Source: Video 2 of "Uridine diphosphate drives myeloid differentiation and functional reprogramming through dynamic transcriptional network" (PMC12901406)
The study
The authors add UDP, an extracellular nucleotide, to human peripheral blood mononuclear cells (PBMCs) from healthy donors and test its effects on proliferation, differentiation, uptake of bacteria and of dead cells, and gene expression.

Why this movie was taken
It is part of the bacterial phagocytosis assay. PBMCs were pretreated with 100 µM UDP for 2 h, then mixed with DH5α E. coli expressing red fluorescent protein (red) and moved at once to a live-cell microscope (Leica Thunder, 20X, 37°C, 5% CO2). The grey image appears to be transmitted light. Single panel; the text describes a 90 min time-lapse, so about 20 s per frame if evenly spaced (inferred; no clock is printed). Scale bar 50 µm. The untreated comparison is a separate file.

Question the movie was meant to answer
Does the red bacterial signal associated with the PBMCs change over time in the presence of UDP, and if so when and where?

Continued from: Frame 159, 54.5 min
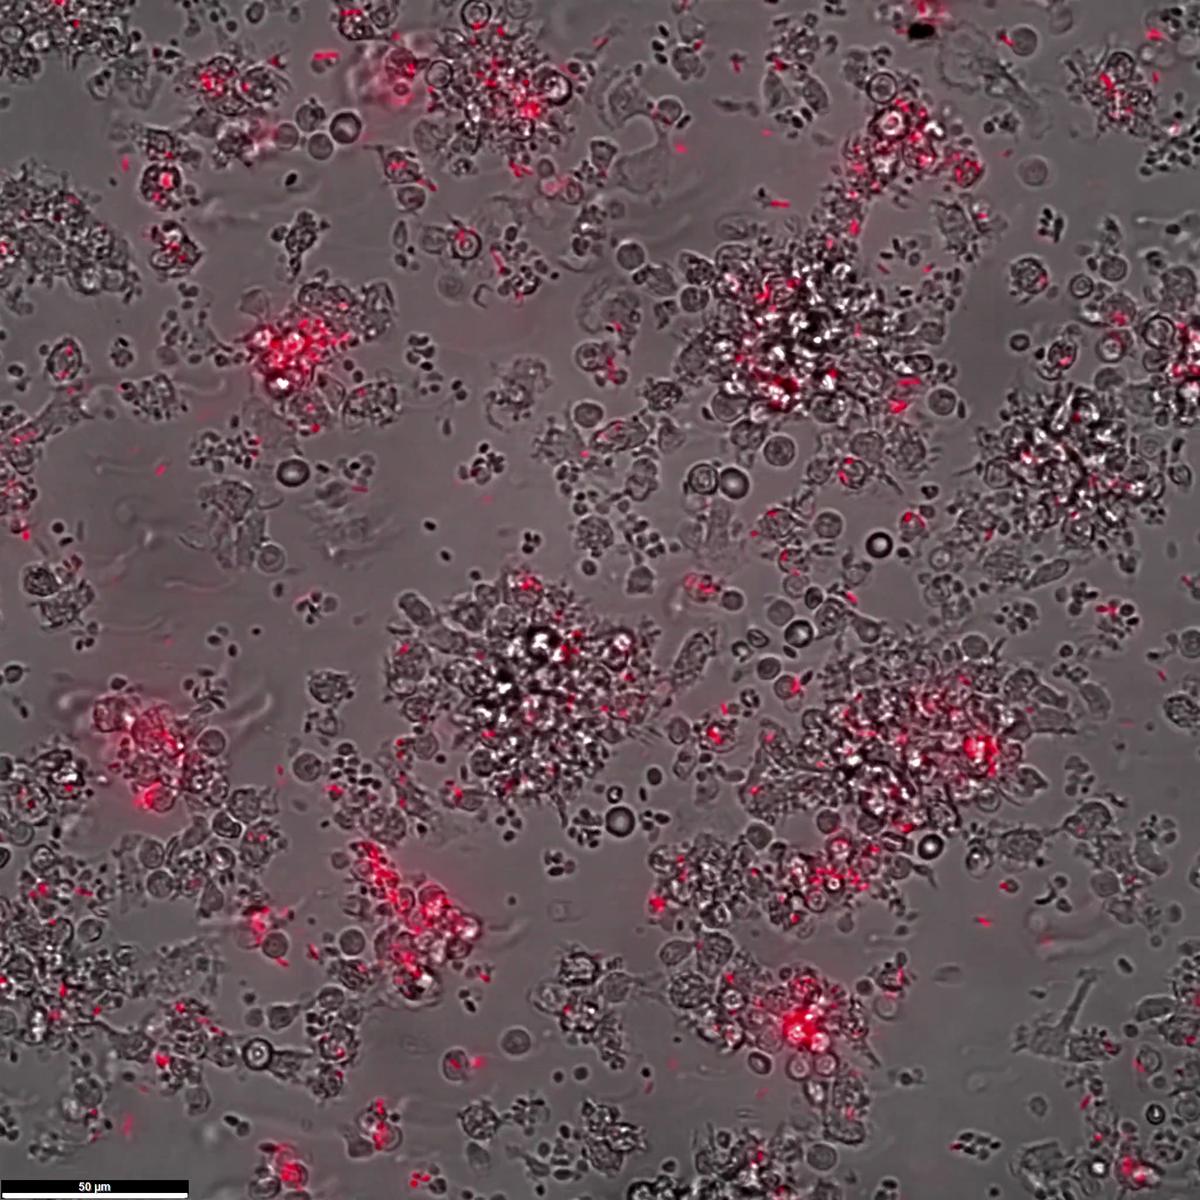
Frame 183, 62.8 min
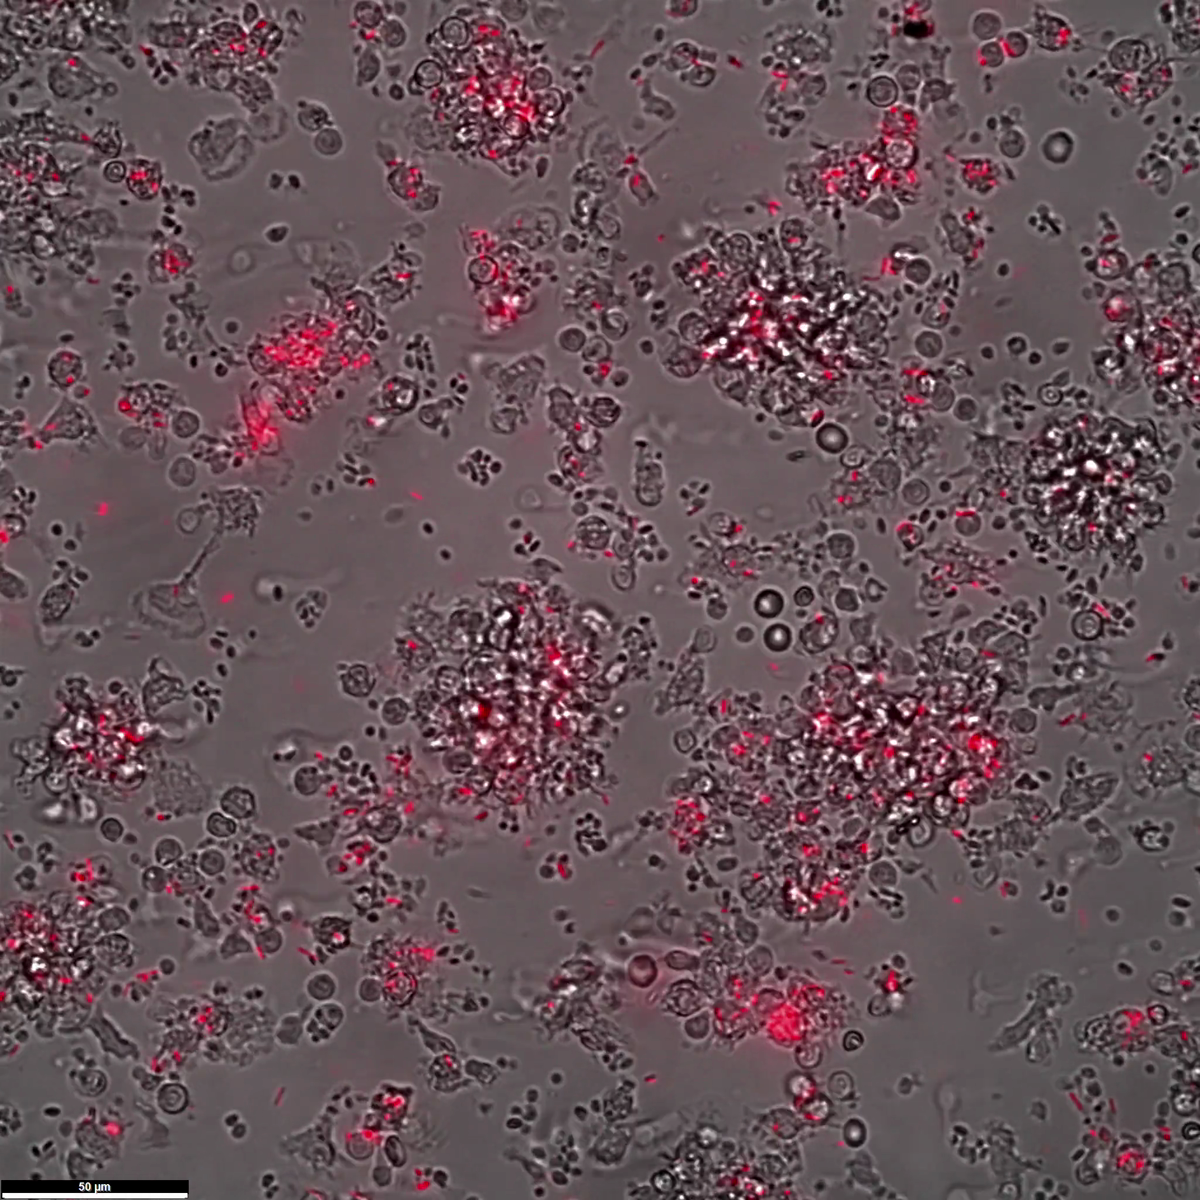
The cells are again losing bacterial load along with whole groups of cells, because adhesion to the dish or to neighbours gives way. The cluster formed when three loaded groups joined held together to about 57 min, blurred and streaked at 58.6–59.0 min, and was gone by 59.3 min, leaving a few RFP-positive cells. It probably lifted off in a current, too abruptly for digestion or RFP quenching. Below the lower-right aggregate, a second loaded cluster built up against the bright group from about 55 min and was swept off between 58.0 and 58.3 min, also within one frame. The compact RFP-bright core beside it stayed put, consistent with firmer binding or uptake. The cell chain between the merged upper aggregate and the loaded group above it let go at about 57 min, and both ends kept their bacteria. Joining therefore concentrates bacteria only for as long as the cells hold on.

The central aggregate, long sparsely labelled, keeps accumulating bacteria slowly, most clearly on its upper right side; brief hazes over it at about 58 and 62.8 min exaggerate the step. Bacteria may be sticking to or being engulfed by phagocytes there, or arriving on loaded cells. The dense aggregate at far right became rounder yet stayed nearly RFP-free, so compaction alone does not bring loading.

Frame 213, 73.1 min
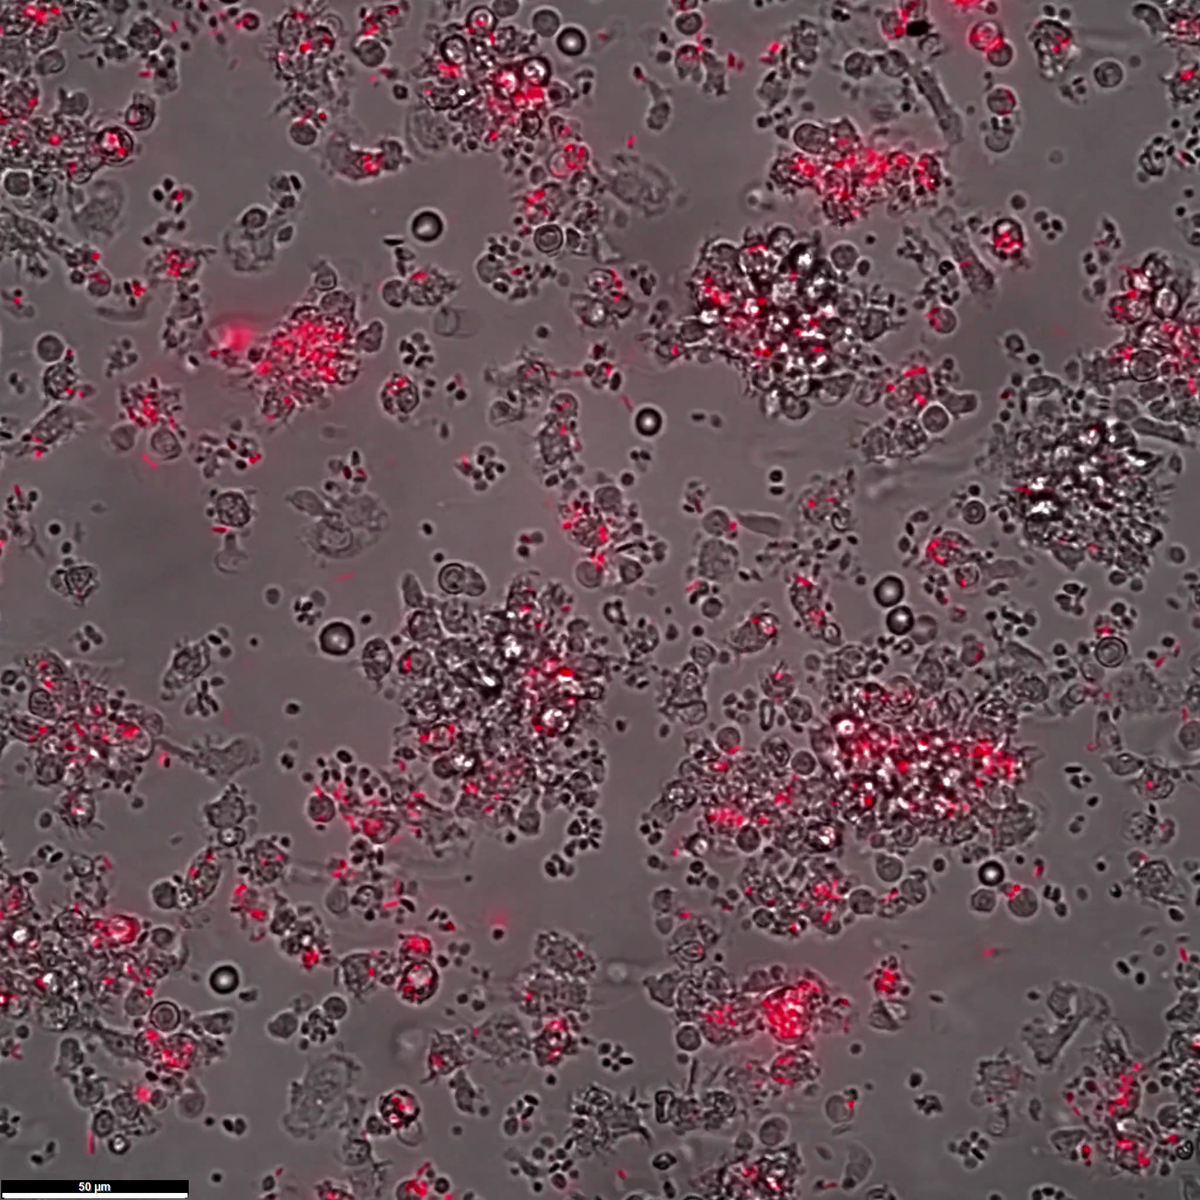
The cells are now building load at several sites that hold it, more than at any earlier interval. The group above the merged upper aggregate gained RFP steadily from about 61 to 67 min and then held it. A blurred RFP-rich mass at its edge at 67.9 min passed within a frame, so the gain is the group's own; one small RFP-positive cell at the aggregate's upper margin did come away and join the group by about 71 min. Capture by monocytes, aided by such joining, would explain this. Not all contacts held: the lower tip of the upper-left cluster, already blurred at 62 min, was gone by about 63.5 min, and a loaded group to the left of the merged aggregate blurred and left at about 66–67 min. Below that aggregate, a small cluster gained RFP from 64.5 min and kept it, fitting firm capture.

The central aggregate's gain lasted mainly on its right side. In the lower-right aggregate, RFP now fills a compact core. The lower-left-centre aggregate's neighbour at far left loosened by 64.5 min, yet stayed labelled, so bacteria bind its cells rather than being merely trapped between them.

Several single round cells now show multiple RFP spots within their outlines, suggestive of engulfment but not proof. The far-right aggregate remains nearly free.

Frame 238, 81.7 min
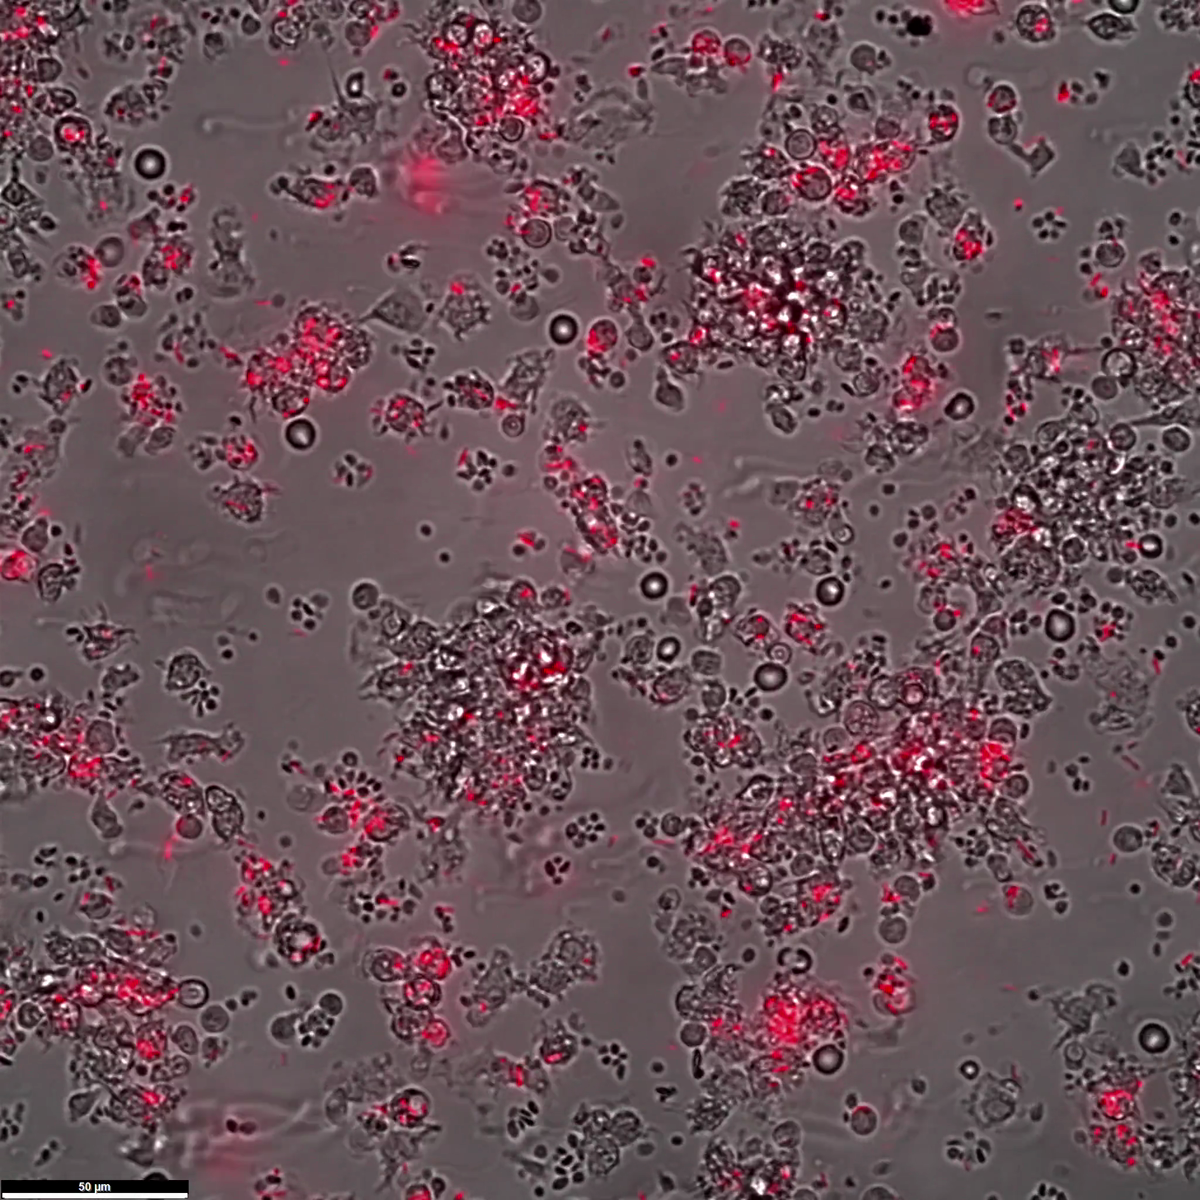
Bacteria-loaded cells are rearranging while keeping much of their cargo. The lower-right aggregate loosened its compact core from about 77 min and spread into a flatter, longer mass; its RFP spread with it and a bright patch stayed at its outer edge. Weaker cell–cell adhesion or crawling would explain this, and retention through the reshaping argues that many bacteria are bound to or inside cells, not just wedged between them. The group above the merged aggregate also opened out, with less RFP by 81.7 min, perhaps because some loaded cells left.

The upper-left loaded cluster shed its blurred neighbour by 74.5 min but kept its own signal. Just to its right, a single ruffled cell, probably a monocyte, held RFP spots throughout and showed more by the end, fitting continued capture and possible engulfment. The far-right aggregate finally has a distinct RFP patch at its lower left edge, though this is too recent to call stable. Blurred masses near the top aggregate at 75.9 and 81.7 min show that loose cargo still circulates.

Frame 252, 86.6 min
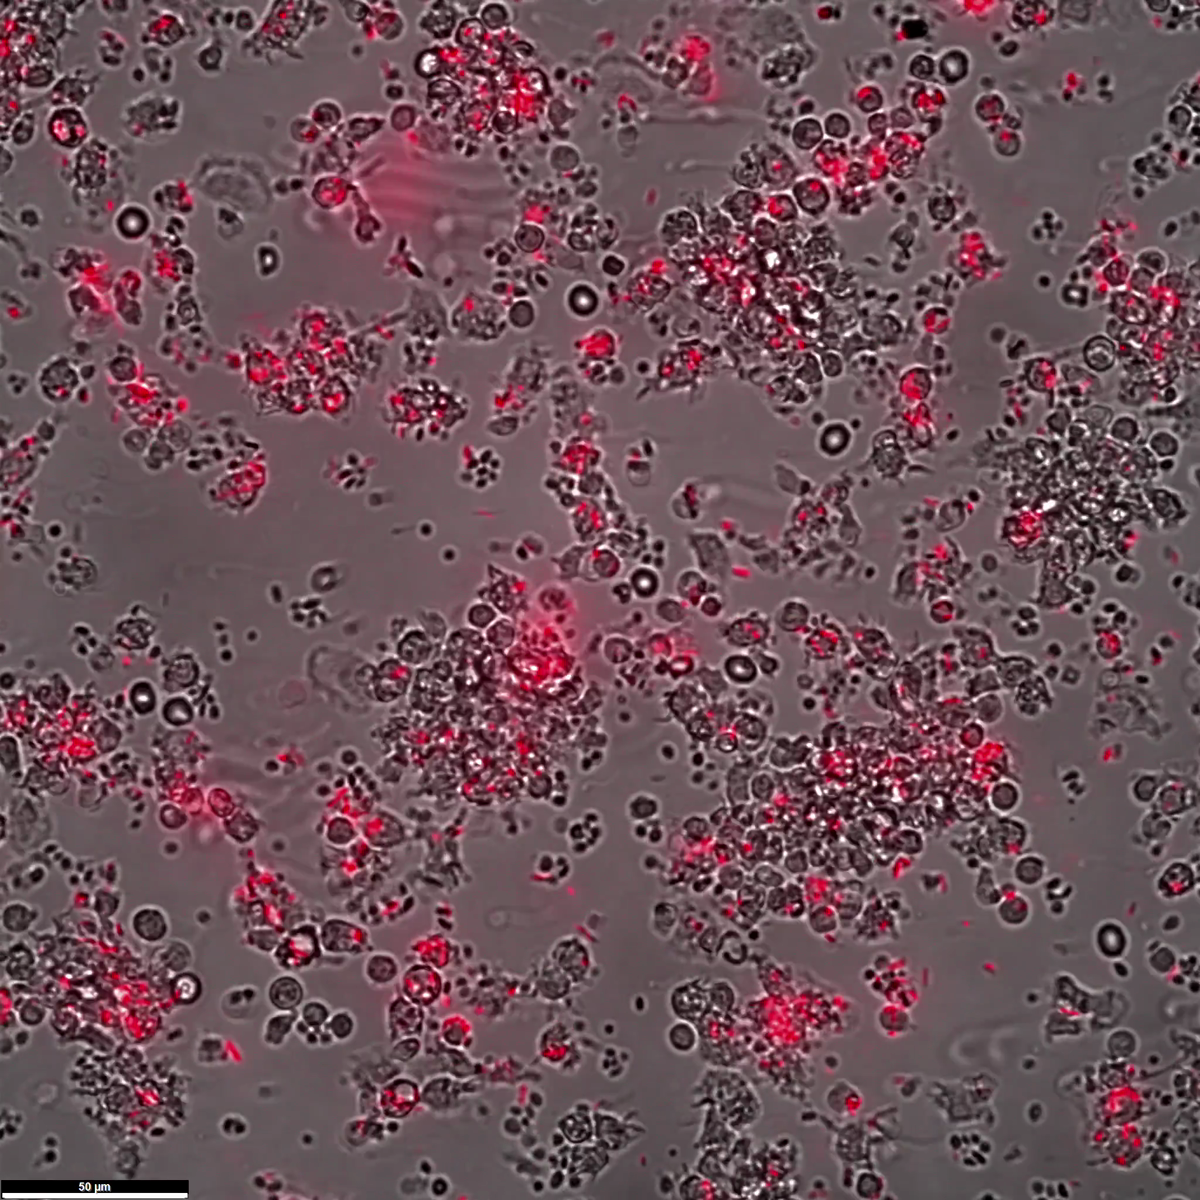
The cells keep most of their bacterial load while the merged upper aggregate relaxes. From about 83 min its compact core opens into a broader, looser cluster with cells fanning out at the rim, probably through weaker cell–cell adhesion and crawling, although focus contributes to the change in core contrast. Its RFP persists, mainly on the left and in the middle, so these bacteria travel with the cells, as in the lower-right aggregate earlier. The outer-edge patch there also remains.

The far-right aggregate keeps its lower-left RFP patch throughout, so that contact now looks firm, although the rest stays sparsely labelled.

Just below the upper-left loaded cluster, one cell appears to be seizing bacteria in bulk. A ruffled, probably monocytic cell, carrying a single rod within its outline, met a round RFP-filled neighbour attached to a platelet-like rosette by about 83 min. The two bodies stayed distinct to about 86 min, then overlapped at 86.6 min with RFP spread across both. This fits uptake of a bacteria-laden cell or of the bacteria on it, though one cell climbing over the other would look similar.

Blurred RFP-rich masses still drift past within a frame or two, so the haze over the central aggregate at 86.6 min should not yet count as gain. Any UDP effect remains unproven.

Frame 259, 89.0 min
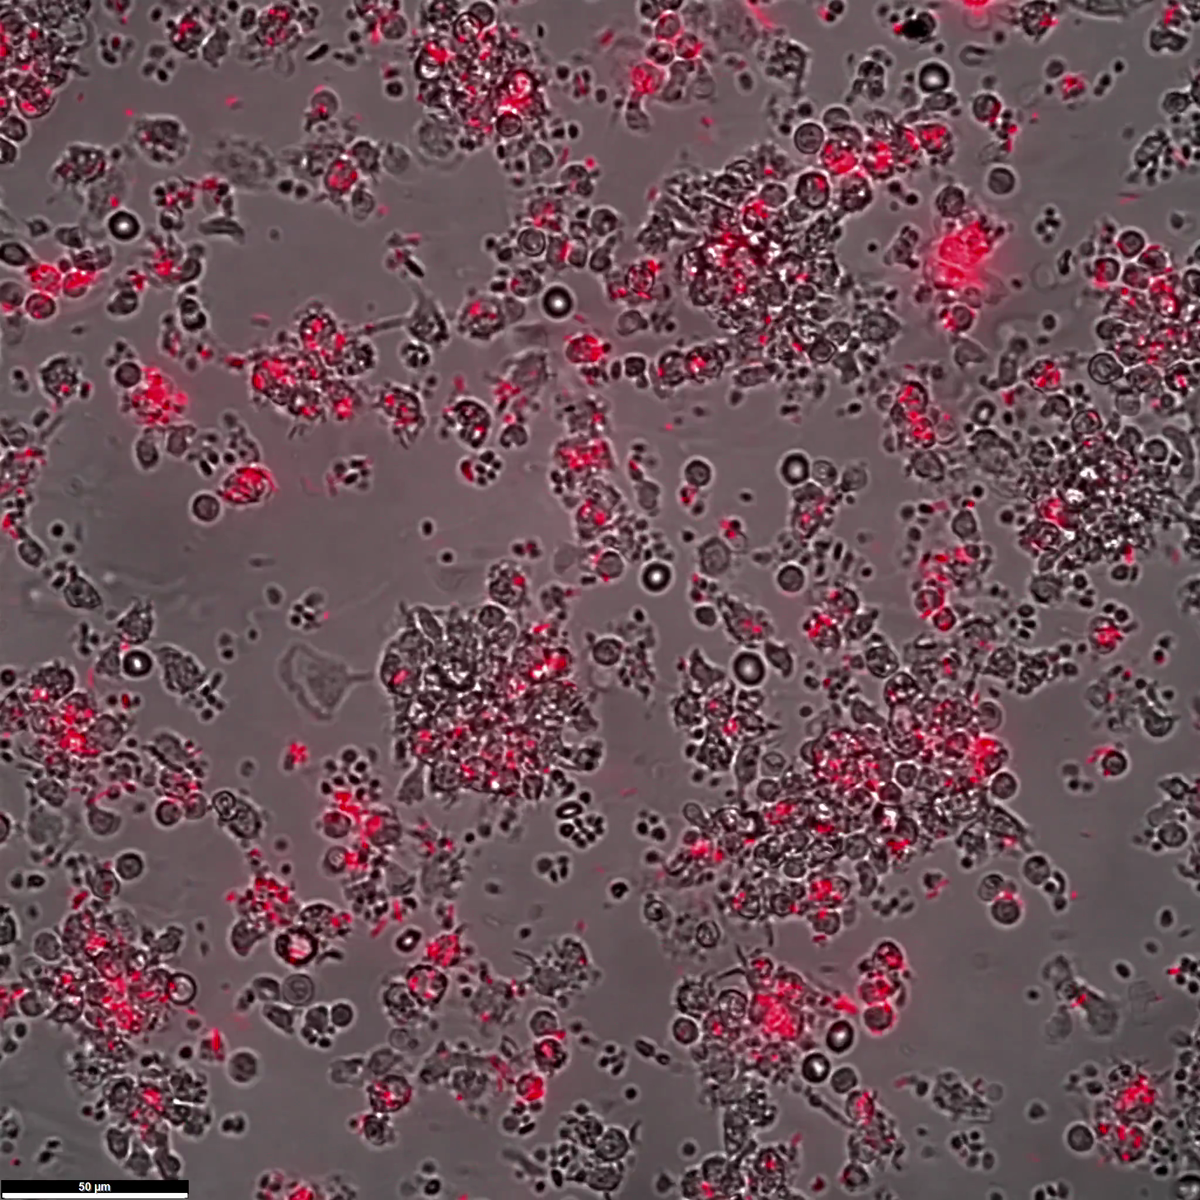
The cells end the recording with most bacterial load held in place, while loose cargo is still arriving. The haze over the central aggregate cleared by 86.9 min, leaving RFP at its right and lower parts, so that haze was passing material and the remaining spots are its firmer load. Other blurred RFP-rich masses crossed the lower half within a frame or two. One loaded clump of cells, between the merged upper and far-right aggregates, arrived by 87.6 min beside two cells that already carried RFP, and was still there but blurring at 89.0 min, so its hold is doubtful.

The ruffled cell below the upper-left cluster and its RFP-filled neighbour now share one outline (by 88.3 min), with RFP across the combined body. This is the most engulfment-like event here, although overlap of two cells cannot be excluded.

A thin, flat, fan-shaped cell is crawling away from the central aggregate. It lay against the edge until 88.3 min, was held by a stretched process at 88.6 min, and by 89.0 min the tip reached barely to the aggregate. A trailing process behind a broad front is typical of a migrating monocyte-like cell; it carries little RFP. Below, round cells kept several RFP spots within their outlines, as engulfment would predict.

Across the movie, cell-associated RFP clearly rose, unevenly and partly through loaded groups arriving.

